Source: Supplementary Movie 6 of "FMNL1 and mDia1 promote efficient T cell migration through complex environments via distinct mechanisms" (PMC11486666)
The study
The authors compare two formins (proteins that build actin filaments), FMNL1 and mDia1, in activated mouse T cells, using knockout (KO) cells on flat surfaces, in 3D collagen gels and in lymph nodes, with and without cytoskeletal inhibitors.

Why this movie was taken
It is the vehicle (DMSO) control for an experiment with a Myosin-II inhibitor; no inhibitor is present here. WT (red), FMNL1 KO (green) and mDia1 KO (cyan; cell bodies look blue to cyan) T cells, activated ex vivo, were labelled with different whole-cell dyes (CFSE, CTV or CTFR) and embedded together in 1.0 mg/mL collagen with 100 ng/mL of the chemokine CXCL10. Colours mark genotype only. Single panel, live time-lapse confocal microscopy; Z-stacks about every 30 s, probably shown as a maximum projection. The clock (min:sec) runs from 0:00 to 25:05. Lines show each tracked cell's path over the previous 10 min. Small bright dots on cells may be tracking marks (not stated). Scale bar 50 µm.

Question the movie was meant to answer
How do T cells of the three genotypes move in this collagen gel without inhibitor, and does their movement differ?

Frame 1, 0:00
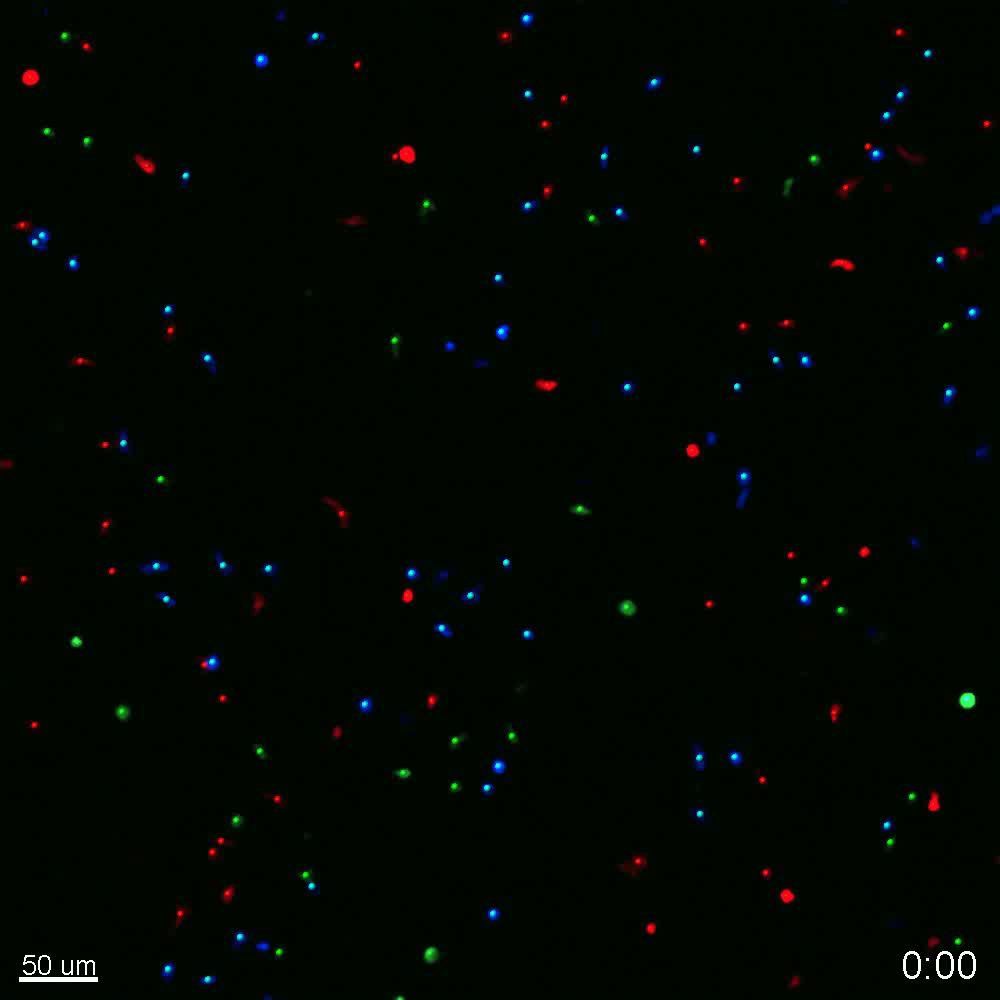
Activated mouse T cells of three genotypes share one collagen gel, so each cell meets the same matrix and the same CXCL10. T cells typically cross such gels by amoeboid migration: CXCL10 signals through CXCR3, actin polymerization extends the front, and Myosin-II contracts the cortex and rear to bring the nucleus and uropod through the pores. Adhesion can be weak because the cell also gains traction by pressing on and threading between fibres. FMNL1 and mDia1 both build unbranched actin filaments; in other work, FMNL1 has been linked to squeezing the nucleus through tight gaps, while mDia1 acts downstream of Rho. With CXCL10 apparently mixed throughout, I would expect boosted random motility rather than directed chemotaxis. Myosin-II is uninhibited here, so the movie gives the baseline for each genotype.

At the start, the cells are scattered, mostly singly, with no tracks yet. Some cells of every genotype are elongated or bent, including several WT cells and an mDia1 KO cell stretched to roughly twice its width, so losing either formin does not abolish elongation. Others are round, including some large WT and FMNL1 KO cells, and may be resting, dividing or dying. Shape suggests polarity, but speed cannot yet be judged, and dye brightness says nothing about formin activity.

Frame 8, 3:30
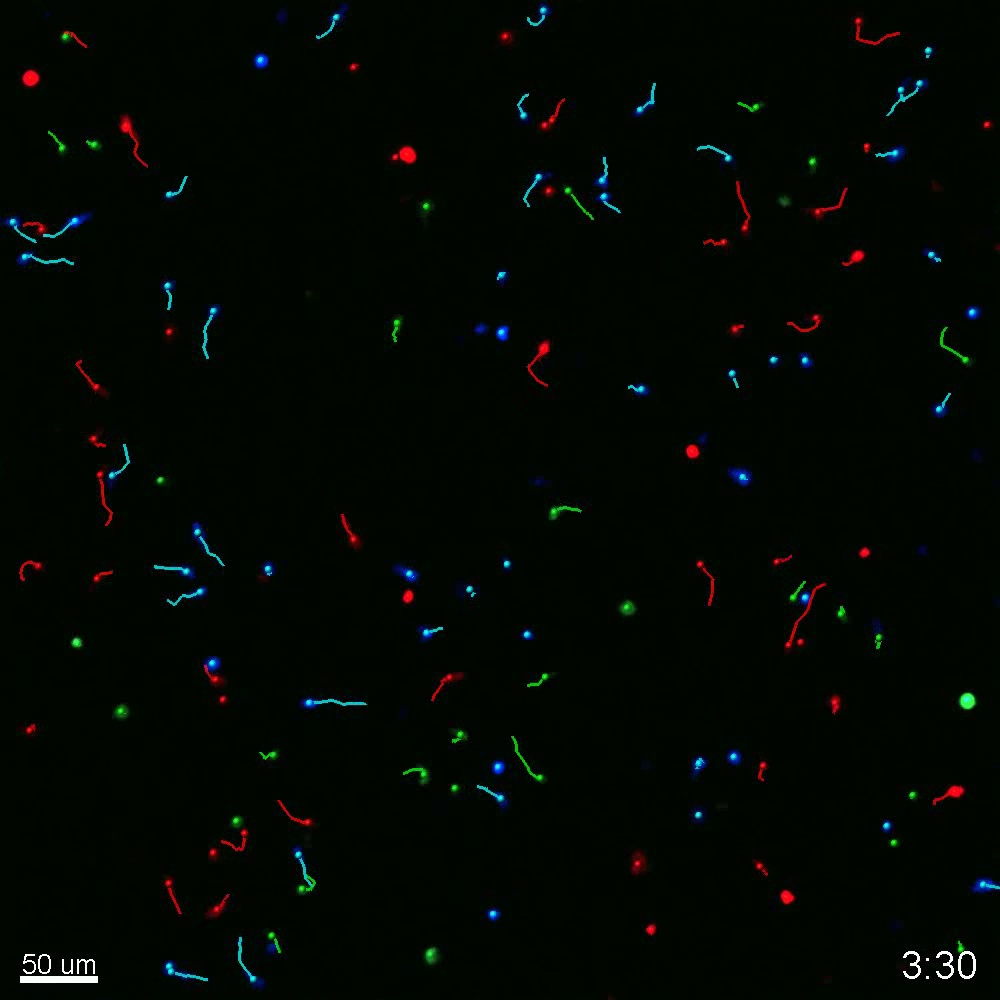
Motile T cells of all three genotypes are now crawling through the collagen, so neither FMNL1 nor mDia1 is strictly required to start moving here. One WT cell leads, covering about 45 µm in 3.5 min (roughly 13 µm/min). The next WT cells cover about 32 µm, no more than the fastest mDia1 KO (about 35 µm) and FMNL1 KO (about 32 µm) cells. These are a few leaders after a short time, so they do not rank the genotypes.

Directions are mixed. Two mDia1 KO cells that began side by side left in opposite directions, and many paths bend sharply, as in the elongated WT cell that advanced and then turned. This fits random motility in evenly mixed CXCL10, with the turns probably reflecting a new actin-rich front choosing another pore.

Many cells in each genotype barely move. The large round WT and FMNL1 KO cells stay in place, which supports a non-migratory state and shows that the gel itself is not drifting. Elongation predicts motility imperfectly: one bent WT cell rounded up and advanced only about 10 µm.

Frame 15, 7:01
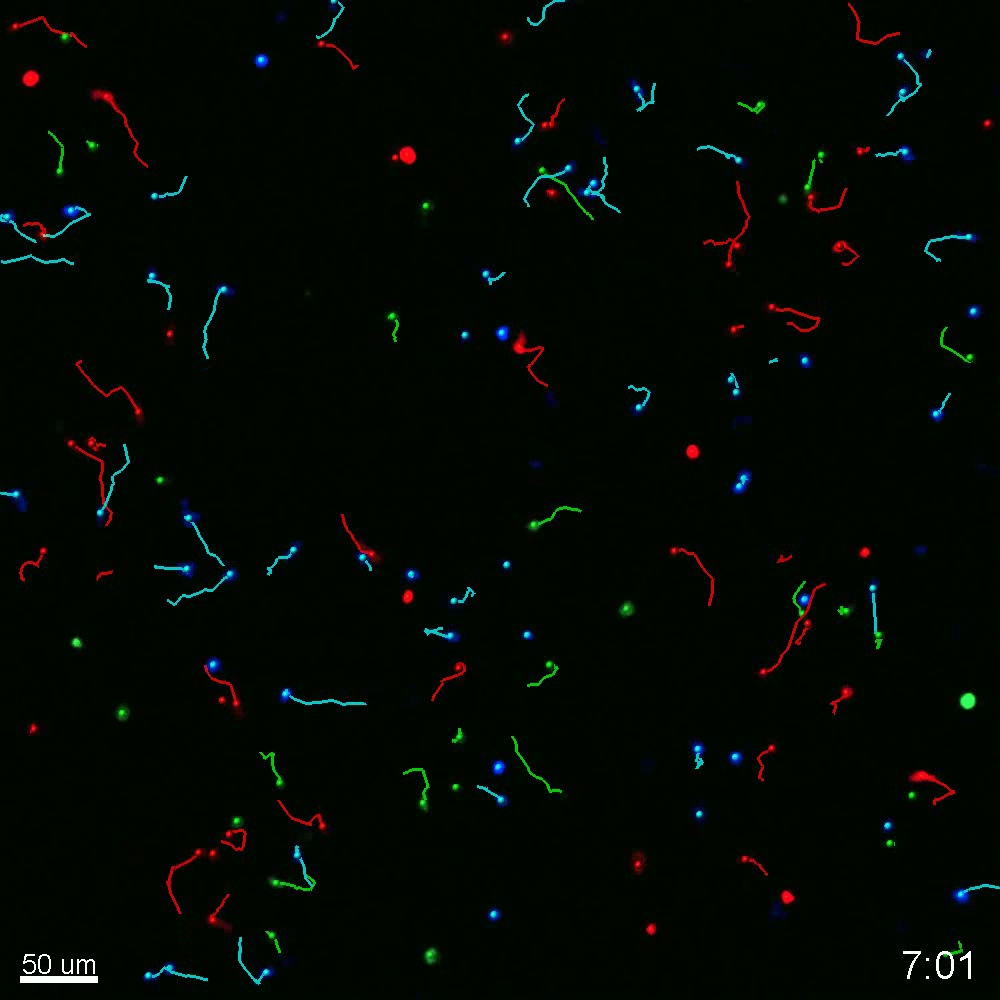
T cells of all three genotypes are migrating in bursts, alternating runs with pauses and turns. One mDia1 KO cell stayed almost in place until about 5:00, then covered most of its roughly 20 µm run within a minute. Another, which ran about 37 µm earlier, took one quick step and then nearly stalled. Some of the cells I called barely moving were therefore only paused; the large round WT and FMNL1 KO cells still have not moved.

Several WT cells also repolarized. One stretched sideways at a sharp bend, advanced, then slowed and extended in a new direction, while another doubled back with an elongated body. A blocked nucleus or a collapsed front could explain such stalls and turns, but neither is labelled.

Faster WT cells added about 25–30 µm in this interval, the best mDia1 KO cells nearly as much, and a leading FMNL1 KO cell about 20 µm. Many FMNL1 KO tracks stay short, hinting at weaker motility, but the ranges overlap and these are hand-picked cells.

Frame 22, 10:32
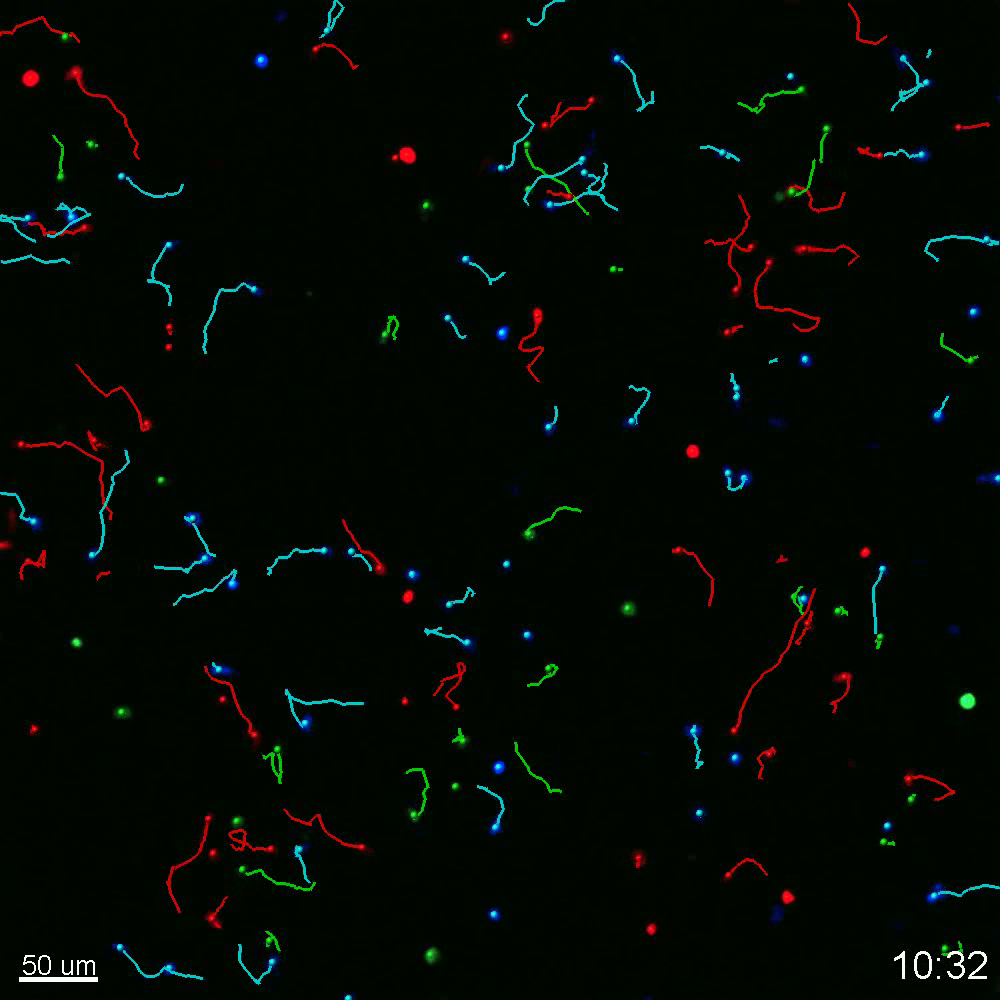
T cells of all three genotypes keep up the run, pause and turn cycle, although fewer tracked cells cover more than 10 µm than in the first minutes, perhaps partly because fast cells leave the imaged depth. The leading WT cell holds its course for about 40 µm (roughly 12 µm/min). Another WT cell alternately lengthens and shortens while advancing about 24 µm up a new path, probably front extension followed by Myosin-II-driven rear retraction, although neither protein is visible.

Several mDia1 KO cells advance 23–28 µm, one after a sharp turn. Some FMNL1 KO cells also run well: one adds about 28 µm, others 20–23 µm, and one doubles back along its path. Loss of FMNL1 therefore does not prevent effective runs or repolarization. Yet only about one in five tracked FMNL1 KO cells moved more than 10 µm, against nearly a third of WT and nearly half of mDia1 KO cells, so a partial deficit remains possible and part of it could lie in how often cells move.

Cells also enter the imaged volume, including an mDia1 KO cell around 7:31, so some short tracks reflect late arrival rather than poor motility.

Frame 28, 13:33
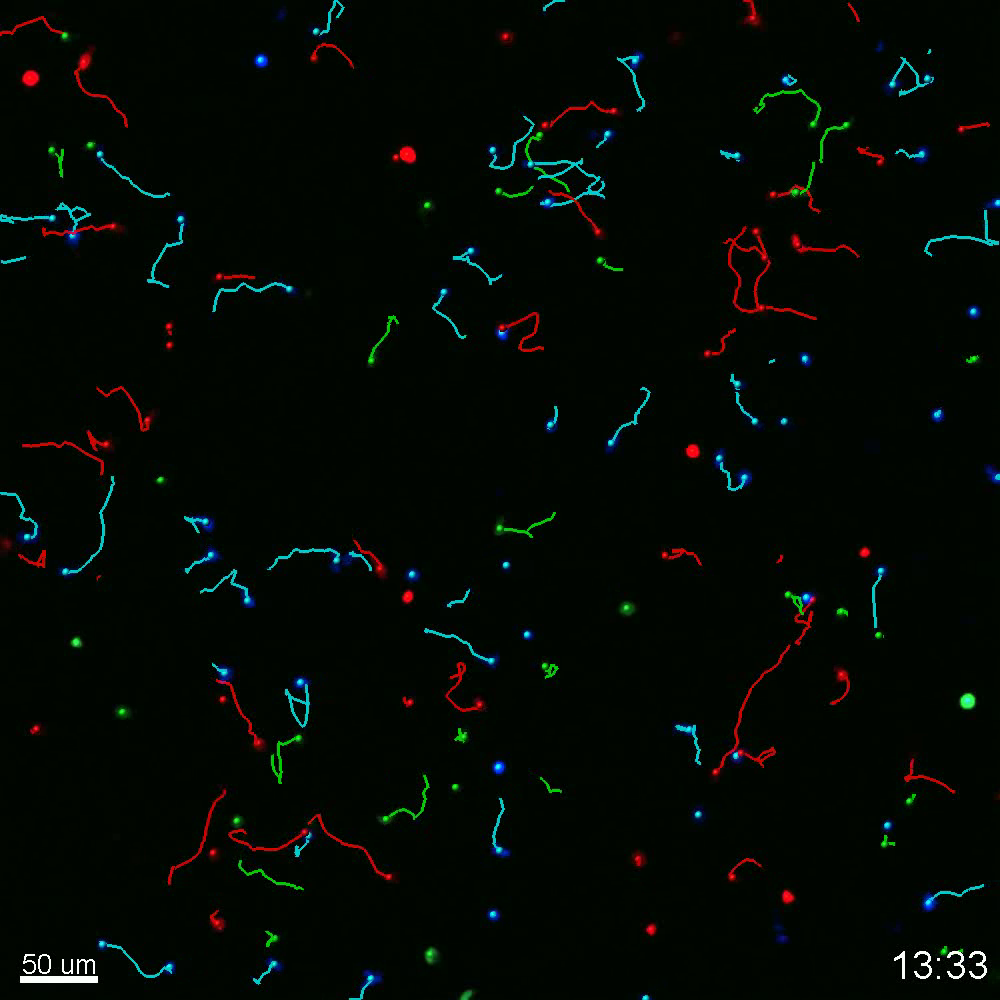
T cells of all three genotypes remain motile, but covering ground depends on persistence as well as speed. One mDia1 KO cell reversed and ran about 26 µm back across its own earlier path, mostly before 12:30, then slowed, so it has travelled far yet ended close to where it had already been. The leading WT cell instead held its course for another 29 µm or so (about 10 µm/min). Such a reversal probably means that a new front formed at another side and steered the cell into a different pore.

A WT cell that had circled earlier now ran fairly straight for about 25 µm. Several FMNL1 KO cells advanced 19–22 µm, again showing effective runs without this formin, while other WT cells stalled after long runs.

Non-moving cells include many WT and mDia1 KO cells. Over these 3 min about 29% of tracked FMNL1 KO cells moved more than 10 µm, much like WT (27%) and somewhat below mDia1 KO (39%), so this interval gives little support to my idea that FMNL1 KO cells move less often than WT. Cells of each genotype also left the imaged volume, which cuts tracks short, probably most often among motile cells.

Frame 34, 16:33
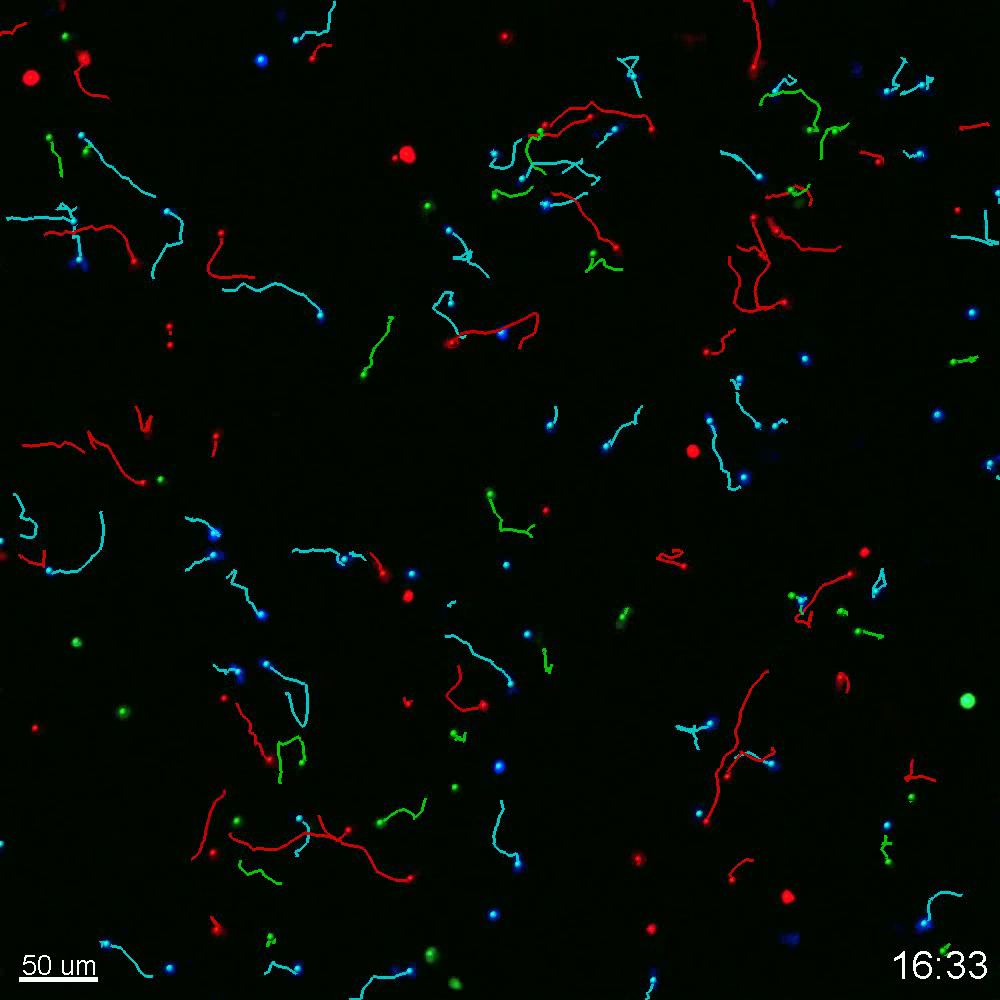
T cells of all three genotypes keep migrating in runs and turns, with no shared arrest after 16 min. The leading WT cell adds about 32 µm (nearly 11 µm/min). Another WT cell advances about 34 µm at a fairly even pace, and a third hesitates, then turns almost at a right angle and runs about 28 µm, probably as a new front finds an open pore.

Several mDia1 KO cells advance about 25 µm. One that had been looping now breaks out and runs clear, so confined wandering can be temporary. Another comes within about 10 µm of an mDia1 KO neighbour by 15:03 and stalls there. The neighbour moves off, and by 16:33 its leading end has split into two lobes, probably two fronts competing at a fork or around an obstacle.

The best FMNL1 KO cell turns sharply and covers about 23 µm, while several others add only 11–16 µm. Among cells moving more than 10 µm, the typical FMNL1 KO displacement is about 12 µm against 22 µm for WT, which again hints at shorter runs, though few cells contribute. One round FMNL1 KO cell pushes out a front at about 16:03 and its body then starts to follow, about 6 µm by 16:33, so some round cells can still polarize. The largest round WT and FMNL1 KO cells stay fixed.

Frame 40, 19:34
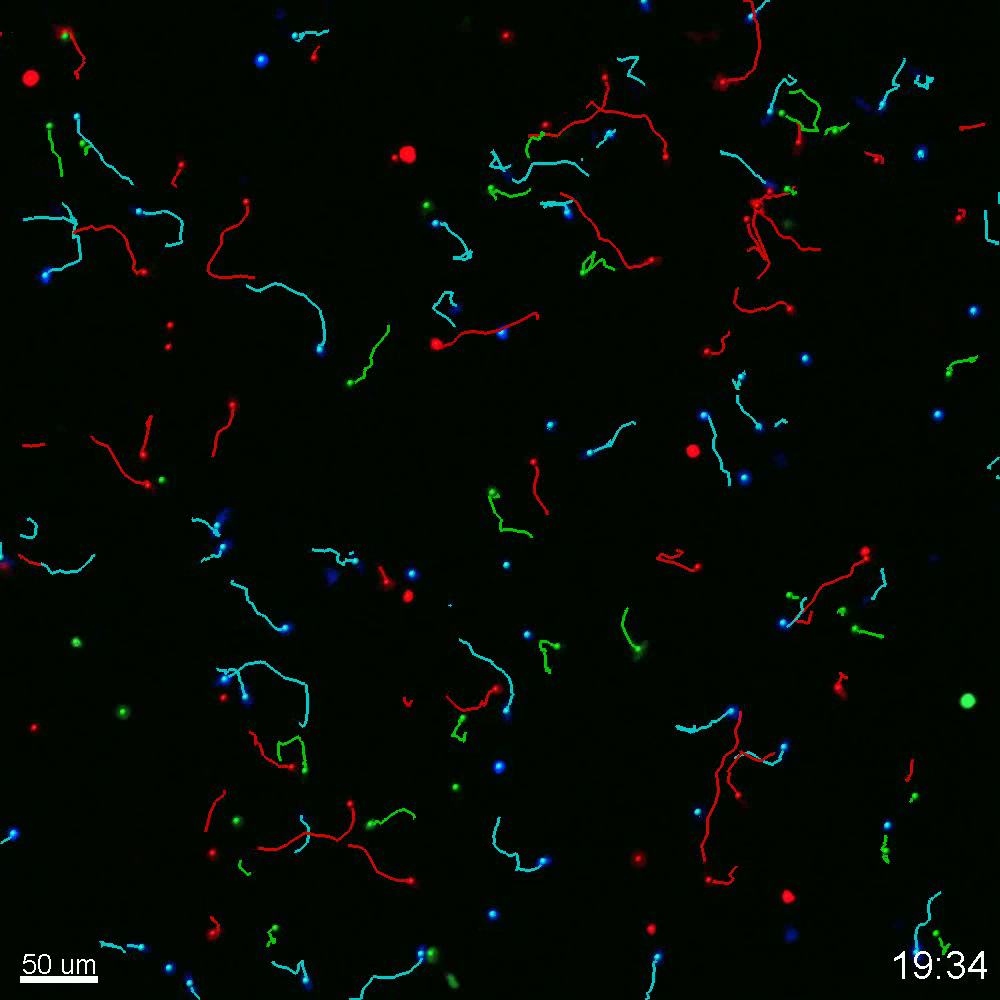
T cells of all three genotypes still switch between stalls and runs, and some of those switches resolve here. The FMNL1 KO cell that had pushed out a front from a round body now runs about 22 µm, so its front formed before its body translocated, with only about half a minute between them. Probably the front gained traction, or met a passable pore, soon after it was built.

Another FMNL1 KO cell doubles back for about 21 µm, but several others, including one that had just turned sharply and run, now barely move. Only about one in twelve tracked FMNL1 KO cells moves more than 10 µm, against about one in five WT and one in three mDia1 KO cells, so FMNL1 KO runs are rarer here; most are also short.

WT cells run 20–30 µm, several bending sharply; one advances about 16 µm in a minute, then slows to a stop. The leading WT cell's path ends after about 26 µm with no cell at its tip, so it probably left the imaged depth. The best mDia1 KO cells cover 22–28 µm, overlapping WT.

Several WT cells converge from different directions on one small area, perhaps through a shared gap; the projection cannot prove contact.

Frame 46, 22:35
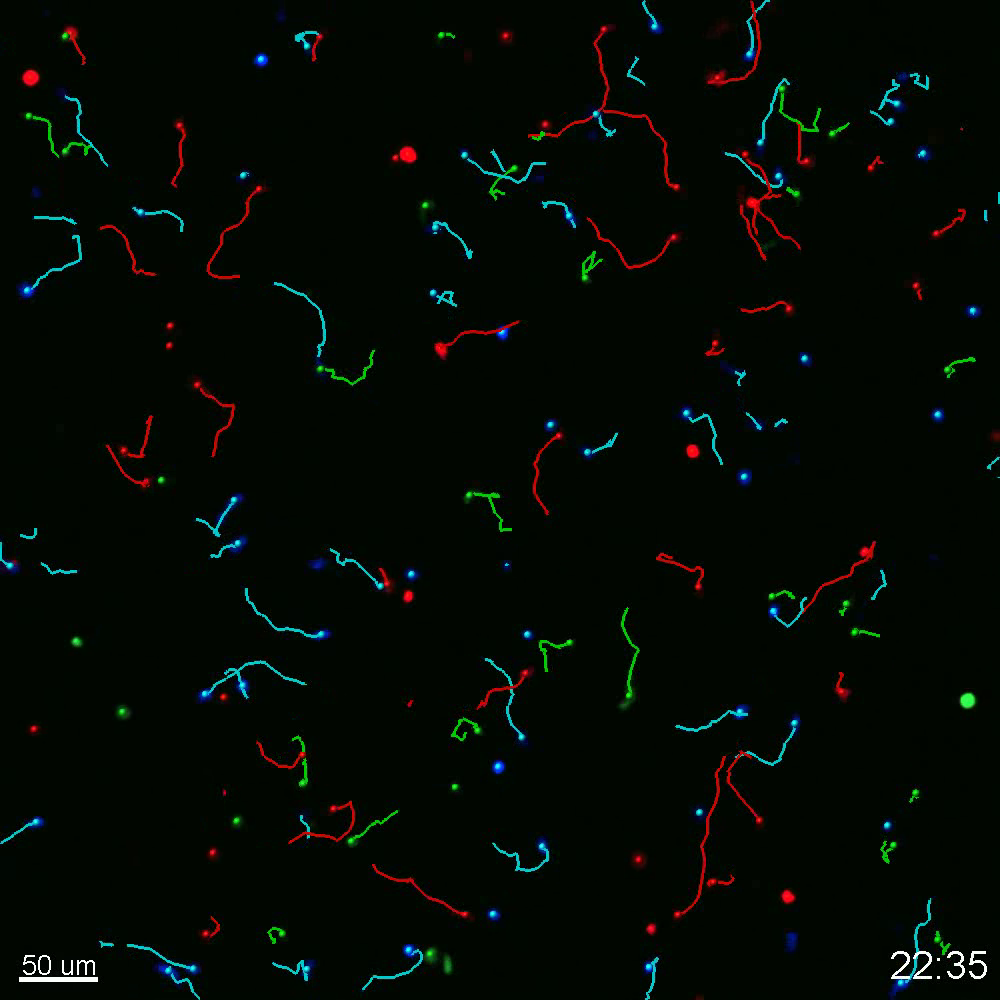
T cells of all three genotypes keep running and pausing, and the best FMNL1 KO run is now close to the others. That cell, the one that had stayed round until it pushed out a front near 16:00, bends sharply and goes about 30 µm in 3 min at a fairly steady pace with a stretched body, so T cells can sustain forward squeezing without FMNL1. Two others cover about 20 µm, one of them after reversing; many FMNL1 KO cells barely move.

Among WT cells, one extends its path by about 41 µm, and another turns sharply for 27 µm. The leading WT path, whose cell I thought had left, resumes about 39 µm farther on with a WT cell at its tip, so that cell probably only dipped out of view for about 1.5 min.

The best mDia1 KO cells cover 32–36 µm. One mDia1 KO cell advances mostly between 20:34 and 21:34, then slows beside a WT cell, perhaps obstructed by it. Two others instead slide past each other, so cell neighbours do not always stop a run.

One WT cell leaves the shared WT area while others remain, so passage through it, rather than stable clustering, explains at least this cell.

